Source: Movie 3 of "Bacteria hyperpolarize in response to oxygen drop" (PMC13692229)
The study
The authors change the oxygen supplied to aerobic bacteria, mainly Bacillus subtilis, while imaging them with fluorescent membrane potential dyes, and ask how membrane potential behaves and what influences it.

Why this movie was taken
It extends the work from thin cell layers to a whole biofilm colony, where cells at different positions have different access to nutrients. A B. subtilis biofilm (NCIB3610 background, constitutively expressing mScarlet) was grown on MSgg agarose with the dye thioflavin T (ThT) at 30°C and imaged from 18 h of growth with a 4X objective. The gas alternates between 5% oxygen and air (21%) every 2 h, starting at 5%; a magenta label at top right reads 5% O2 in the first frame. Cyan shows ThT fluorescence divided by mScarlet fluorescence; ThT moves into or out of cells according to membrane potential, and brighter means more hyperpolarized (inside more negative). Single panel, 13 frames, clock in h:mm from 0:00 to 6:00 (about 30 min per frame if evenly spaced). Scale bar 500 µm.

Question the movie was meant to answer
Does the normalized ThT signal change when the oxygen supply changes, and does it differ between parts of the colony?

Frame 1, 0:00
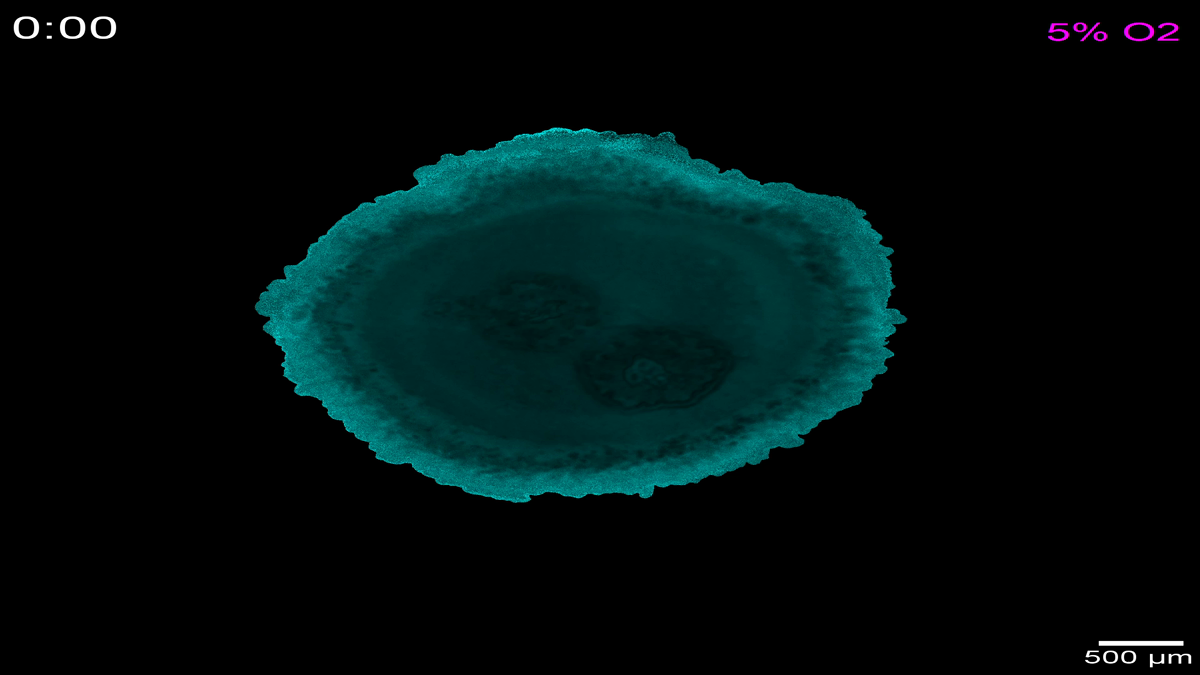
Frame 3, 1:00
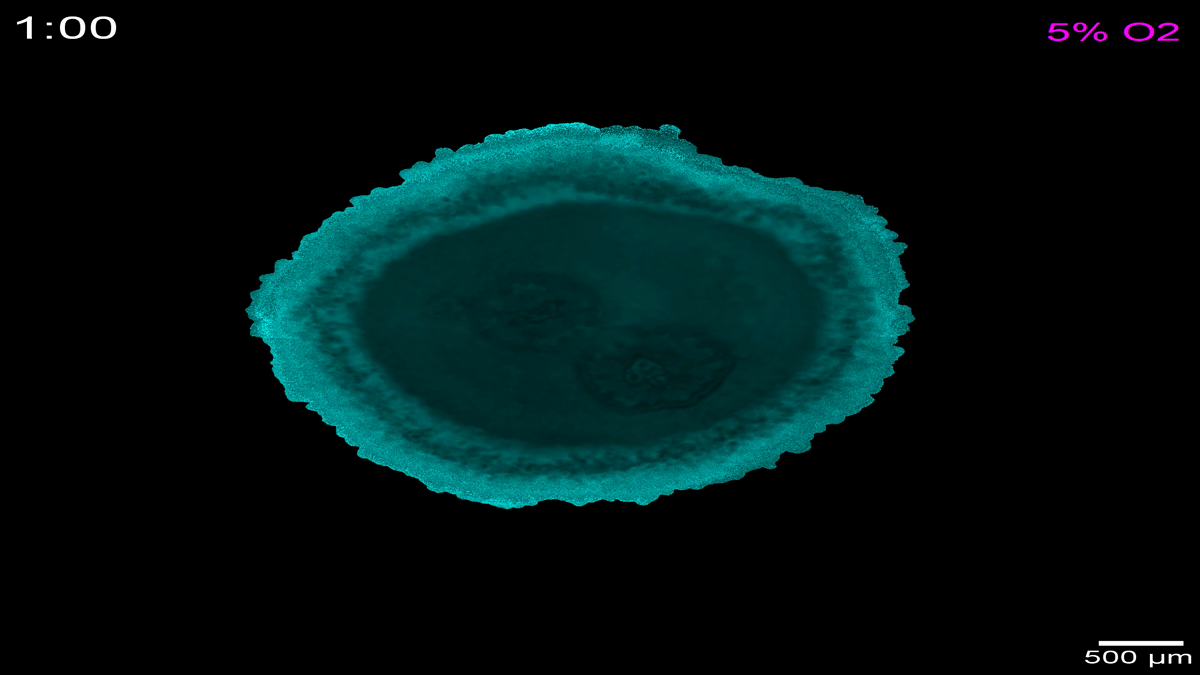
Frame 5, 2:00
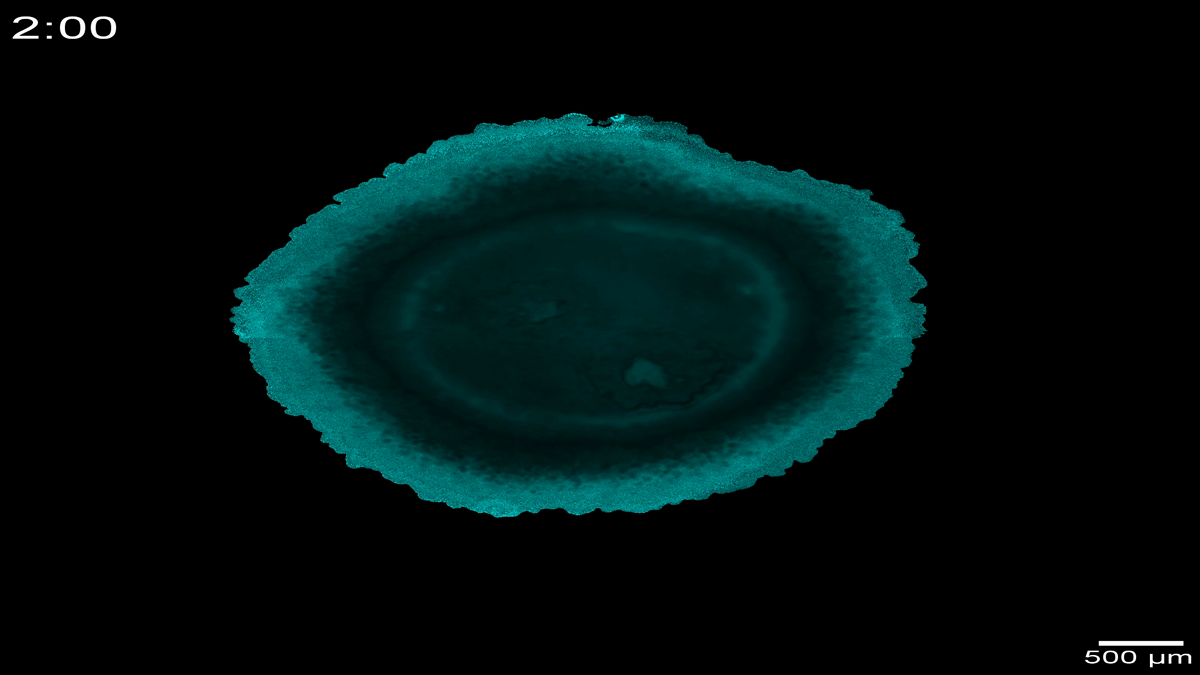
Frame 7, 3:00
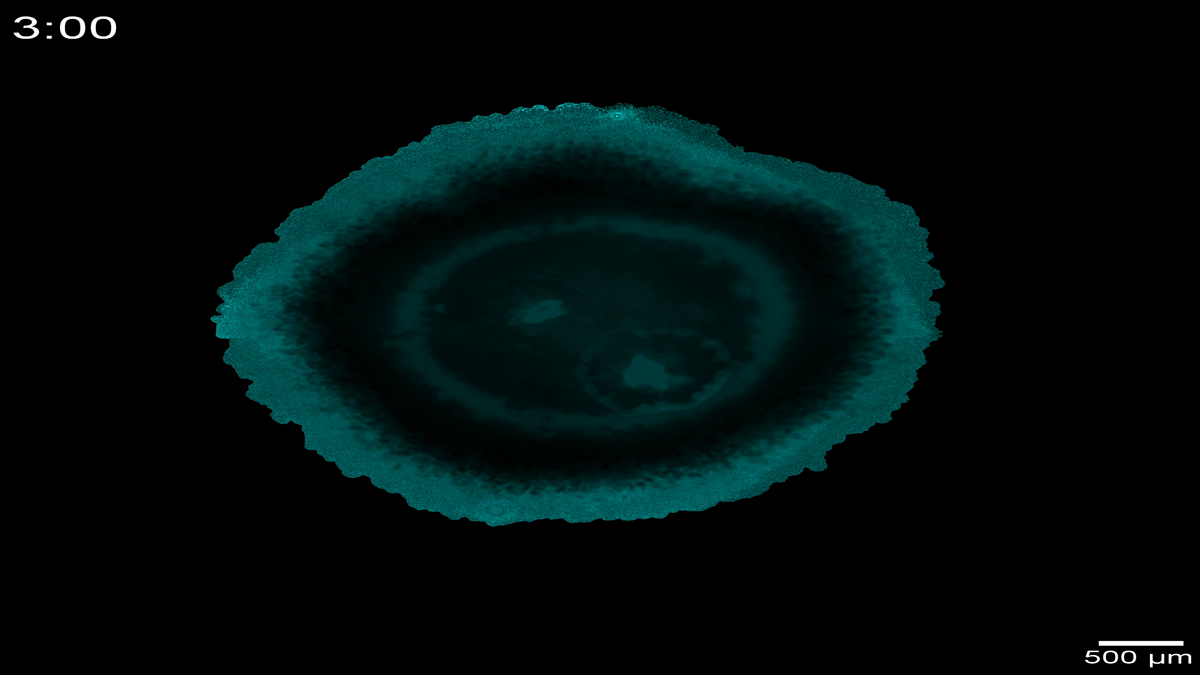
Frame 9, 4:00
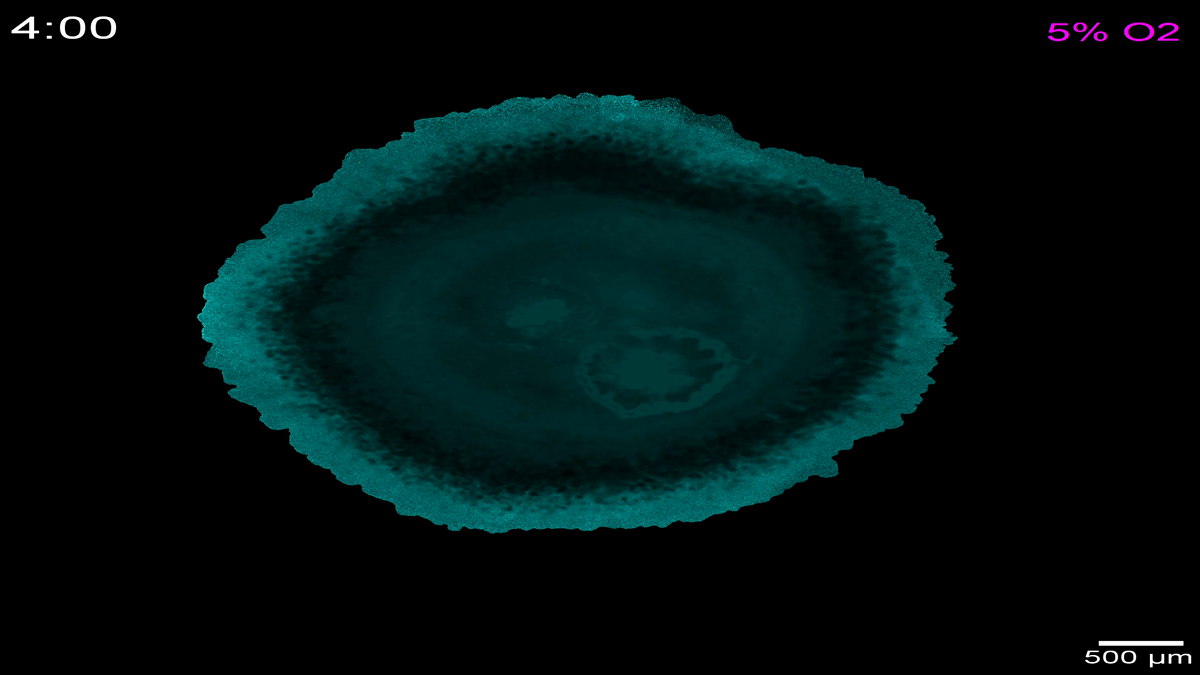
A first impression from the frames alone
Cells carry more normalized ThT in 5% oxygen and less in air, opposite to the simple respiration expectation. Seen: the outer band rises through 1:30 at 5% oxygen, falls from 2:00 in air, climbs again from 4:00 to 5:30 at 5%, and dims at 6:00 as the label disappears. Known: less oxygen should reduce proton pumping and, taken alone, weaken the voltage. Inference: ion balance (for example potassium efflux) may overcompensate, so low oxygen leaves the cell interior more negative. The mScarlet denominator also depends on oxygen through maturation and could mimic part of this, although the fall behind the edge is large for half an hour.

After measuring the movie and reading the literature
Low oxygen raises voltage-dye signal in bacterial colony
In one bacterial colony the voltage-dye signal rose when oxygen was lowered and fell when air returned, most clearly in the outer zones; this is already the main published result of the source paper.

Respiring bacteria build voltage by pumping protons, so less oxygen might be expected to weaken it. The tests that would settle the cause could not be run here: raw ThT and mScarlet are not supplied separately, there is no constant-gas colony, and the paper's panels were not available. What can be tested is the sign and timing of the signal.

They hold in the outer colony. At the edge, the signal climbs from 102 to 144 at 5% oxygen, falls to about 82 in air, climbs to 121, and drops to 109 when air returns. The edge and the zone behind it each follow the gas in 11 of 12 steps, and all 8 edge sectors agree. In Movie 1, where ThT is shown without normalization, 75 of 75 cell patches brighten at 1% oxygen and 75 of 75 dim when air returns. I confirm the observation for these zones, in one colony and one pad.

The claim is narrower than "whole colony". The core follows in 9 of 12 steps, rising in air before the gas changes. Outermost cells left behind by growth recover little. The two central wrinkles brighten at the first return to air, then stay at one fixed level regardless of gas; thousands of core pixels pile up at that level, which suggests camera saturation (inference). My earlier spot values were mislocated and are withdrawn. Core data should carry little weight.

The mScarlet denominator cannot be the main cause in Movie 1. In the colony it may still exaggerate the size: the loss needed to fake the rebound is 68% at face value but 27% or less if the display hides a large offset.

Hyperpolarization with potassium efflux contributing is the best explanation, about 70%, resting largely on experiments the paper reports in text: other dyes, valinomycin, extracellular potassium and mutants. Potassium as sufficient cause is untested, since no knockout abolishes the response. Reduced export of cationic dye as ATP falls remains open; Hennes et al. acknowledge a pump effect on ThT in E. coli.

None of the main finding is new. It is the source paper's title, and Fig. 5d-f, by legend, plots this colony at the same time points. The nearest separate paper I opened, on gonococcal colonies, already linked oxygen depletion to hyperpolarization.

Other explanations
1. mScarlet denominator. For: oxygen-dependent maturation gives the same sign, and the paper's mScarlet strip (Extended Data Fig. 5a) could not be viewed. Against: Movie 1 is captioned as ThT signal without normalization and shows the change in 75 of 75 patches. In the colony, pixels 40-60 px deep rise 8 to 27 in the first low-oxygen frame; mature mScarlet would have to drop by 68% at zero display offset, 27% at offset 40, 17% at offset 80, so this argument is weaker than it first looks. About 6% as main cause; about 35% as a contributor to size.
2. Less energy-dependent dye export as ATP falls. For: the paper reports lower ATP in low oxygen; Hennes et al. cite a pump effect on ThT in E. coli. Against: reported potassium data and mutants. Not tested in the text read. About 15%.
3. Detector saturation and display scaling. For: pinned values in the core. Against as general cause: the edge and behind-edge zones move freely with the gas in 11 of 12 steps. About 4% for the main effect, about 75% for the central spots.
4. Cell shrinkage concentrating dye: reported at 1% oxygen; judged too small for the 2.4-3.3-fold rise in Movie 1 (inference). About 2% alone.
5. Gas-independent potassium oscillation or drift: only 3 switches in one colony, so timing alone cannot exclude it; Movie 1 reverses with the opposite schedule, and the paper lists no-shift colonies (Extended Data Fig. 5c-g, not viewed). About 3%.

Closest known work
Nearest: PMC13692229 (source, opened): same movie, same observation, same potassium explanation; nothing of the main finding is left as new.
PMC9847958 (opened, passages): Hennes et al. 2023, Neisseria gonorrhoeae colonies; hyperpolarized shell attributed to oxygen depletion and absent with nitrite over 4 h. Differs: species, TMRM, self-made gradient, travelling shell, potassium influx after it passes.
PMC11928028 (not opened, abstract only): E. coli biofilm hyperpolarization under light stress; different trigger.
Arjes 2020 and Kirchhoff & Cypionka 2017: known only as cited by the source paper; not opened, Arjes not found by search.

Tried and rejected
My first report placed the central-spot boxes off the spots. Relocated by peak finding, the true spots brighten in air and then sit at a fixed level; the earlier 42 and 39 values for them are withdrawn. "No saturation" was also too strong: the display maximum is rarely reached, but a pinned level at 56 in the core suggests camera saturation. The near-impossible mScarlet loss was softened after testing display offsets. Growth as the cause: rejected by edge-relative and fixed-depth measurements, with the outermost fixed bin as an exception. Asymmetry: 8 of 8 sectors agree. Movie 4 phase difference falls in the core at 5% and rises in air (44 to 76-88, then 9-20, then 42): a gas-linked optical or motion change in the core that was not explained. Dye-efflux literature searches gave no direct B. subtilis test.

